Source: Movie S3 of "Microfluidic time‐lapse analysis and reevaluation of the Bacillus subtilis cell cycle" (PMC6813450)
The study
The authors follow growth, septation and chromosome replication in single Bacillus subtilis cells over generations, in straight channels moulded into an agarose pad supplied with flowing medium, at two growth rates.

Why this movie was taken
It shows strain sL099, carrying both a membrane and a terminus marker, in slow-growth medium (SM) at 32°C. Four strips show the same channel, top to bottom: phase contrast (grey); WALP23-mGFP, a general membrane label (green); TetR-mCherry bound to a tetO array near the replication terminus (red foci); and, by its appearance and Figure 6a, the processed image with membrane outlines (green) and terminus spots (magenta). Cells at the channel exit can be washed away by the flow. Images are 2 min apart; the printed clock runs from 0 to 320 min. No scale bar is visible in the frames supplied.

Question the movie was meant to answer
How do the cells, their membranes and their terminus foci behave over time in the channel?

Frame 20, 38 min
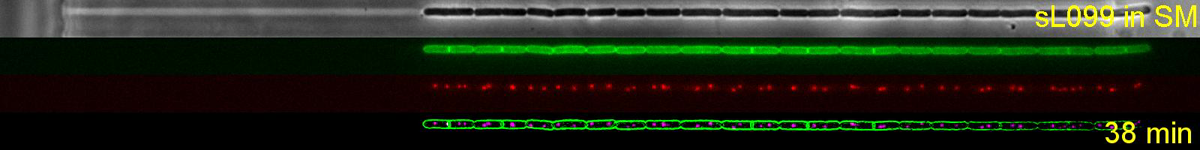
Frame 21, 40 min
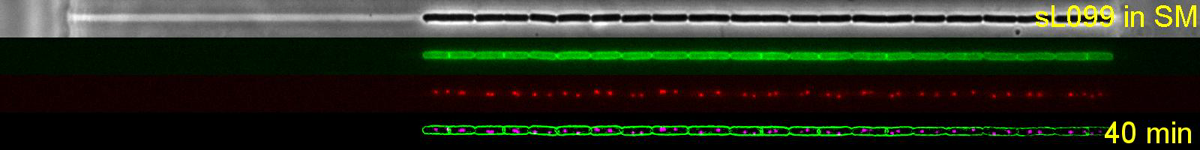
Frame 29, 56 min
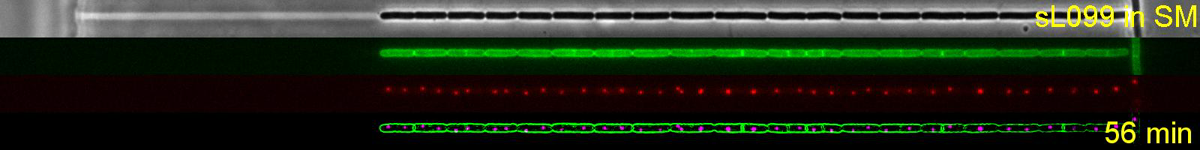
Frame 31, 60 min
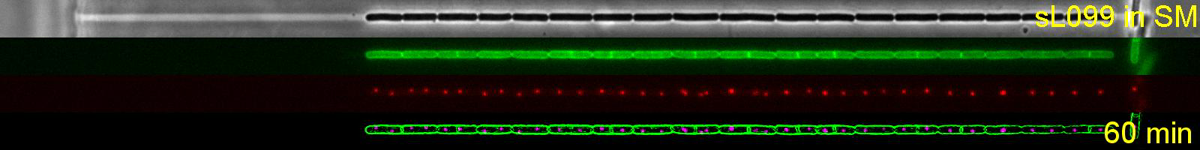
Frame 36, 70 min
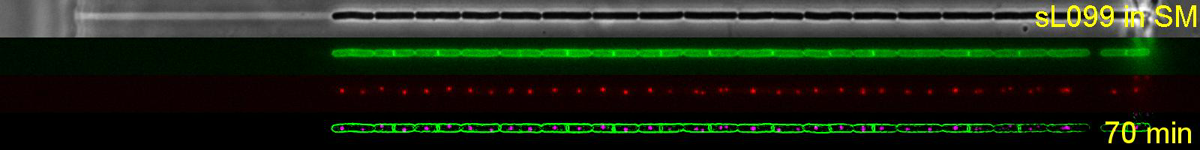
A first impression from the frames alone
Sisters drift apart in septation time but stay closer in terminus timing. Seen, from the tracked notes: the innermost cell septates by about 78 min and its sister by 62-64, roughly 14 min apart. Yet the next TetR pairs appear at 86-88 min in the late septator and about 90 in the early one, so the order is reversed. In the next generation, septa differ by about 16-20 min (near 110 versus 126-130) but new terminus pairs only by about 6 (126 versus about 132). At 232-244 min the earlier-septating rod again pairs its termini later. Inference: the chromosome cycle may keep its own time, with septation floating within it, so a late septum is followed by a short wait to the next terminus pair. Only three neighbour comparisons, and 2-min sampling, support this.

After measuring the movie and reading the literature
Sister cross-wall and terminus timings loosely linked
In one row of growing Bacillus, a few sister cells build their cross-walls far apart in time while their daughters' chromosome ends separate almost together, but over 36 sister pairs the order usually agrees and chromosome timing varies about as much, so the striking cases are extremes of a loose link whose cause is untested.

The first reader saw two sister cells at the end of the row build septa well apart in time, while their daughters' terminus foci separated almost together and in reversed order. Those events are in the pixels: septa at about 76 and 60 min, focus separation at 84-86 and 88 min. Of the three named comparisons, two are reversed and one is only compressed; the third pair may not be sisters. The reader left out that the first sisters' own termini separated up to 14 min apart.

What the claim needs, and what could not be done, comes first. There is no second terminus movie, no initiation or FtsZ marker, and so no test of mechanism. Birth-length difference does not explain the sister link. With raw septum onset the link itself is not significant (p=0.097).

I tracked 106 new septa. Sisters differ by about 10 min RMS in terminus separation, 10-15 min in septation depending on definition, and about 9 min in the next terminus separation, or 11 min without averaging nieces. Septum differences exceed next-terminus differences in 19 v 15 pairs by one definition and 24 v 11 by two others, so the title has some support. Against it, own-terminus differences are not smaller than septum differences.

The reversal is not the rule. Later-septating sisters have later next termini in 20-24 of 36 pairs, and earlier in 9-14. Among the 11-19 pairs with large septum differences, 1-6 are reversed with resolved foci and 2-8 with focus elongation. The sister correlation is 0.43-0.44 for the two remeasured onset definitions, with slope near 0.3 and lineage-clustered intervals that just exceed or touch zero (7 founders). A free chromosome clock predicts no such link; a full reset predicts a slope near one. The per-cell slope of 0.66 also lies between the simulated alternatives, although large timing errors bring either close.

My reading is loose positive coupling, with the reader's pairs being selected extremes. Regression to the mean is expected, but the mirror-image check rests on 7 pairs and nearly vanishes in 4 with the other split measure. Common control by size or growth is inference only.

The source paper already reports that termination and division are largely disconnected (Fig. 6; septum definition, Fig. A1). What remains new is the sister-to-niece comparison in 36 pairs from one channel. My pair-to-septum time (27-34 min) disagrees with the paper's 47 min, which I could not explain.

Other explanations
1. Autonomous chromosome clock with septation floating in it (strong form about 10%). For: r=-0.45 between pair-to-septum and septum-to-next-pair time (n=74, p=1e-4), stronger than a reset with small errors predicts (-0.05 to -0.12); |dS|>|dTnext| in 24 v 11 pairs with half-plateau; next termini compressed to 3-4 min in pairs with large dS. Against: compensation weaker than clock simulations (-0.60 to -0.71), slope 0.66, same-order sister correlation. With 6-min split errors the clock range reaches slope 0.54 and r -0.43, so it overlaps the measured intervals and is not excluded by the per-cell test alone; raw onset times also leave it open.
2. Septation resets the chromosome cycle (about 5%). For: positive sister correlation. Against: slope below 0.85-0.96 (6-min-error range starts at 0.67, so only just), sister slope about 0.3.
3. Timing error and resolution account for all of the apparent compensation (about 20%). For: two septum definitions differ with SD 2.9 min and two split definitions with SD 4.5 min; about 6 min septum error would give the observed covariance; error in dS also attenuates the sister slope. Against: the large named examples are visible in membrane and terminus strips.

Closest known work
Nearest: PMC6813450 (source, opened): same strain and movie; shows variable D* and termination-division uncoupling in 556 cells; no sister comparison found. What is left as new is only the sister-to-niece transfer (36 pairs).
PMC4680914 (opened, passages): E. coli, D period shortens with size at termination; same kind of variable D; no sister test in passages read.
PMC8594374 (opened, passages): models and data stating initiation and division are independently controlled in E. coli and B. subtilis; initiation rather than termination.
PMC8555983 (opened, passages): E. coli, two concurrent processes limit division; similar partial coupling, different marker.
PMC6890467 (opened, passages): E. coli double adder set by initiation; a contrary model.
PMC6918070 (opened, passages): B. subtilis DnaN single-cell cycle, invariant initiation size; no sister terminus comparison in the passages returned.
Searches on sister/lineage timing gave no direct match among titles and abstract openings.

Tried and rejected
Duplicated frames rejected (no zero-difference consecutive frames). Gross mistracking rejected (registration 1.54-1.86 of 2; continuous septum lines), but some tracks start on transient peaks (fractions 0.32-0.65), so onset was remeasured on back-extrapolated paths. S35 calls the innermost septum early (frame 33 against half-plateau 39), so all definitions are reported. Focus elongation was used as a second split time. Tested and not supported: birth-length difference as the cause of the sister link. My earlier statement that mirror-image selection confirms regression to the mean is weakened: it holds for 7 pairs with resolved foci and barely for 4 with elongation. S1 half-plateau timing is noisy (interdivision SD 19 min) and not relied on.

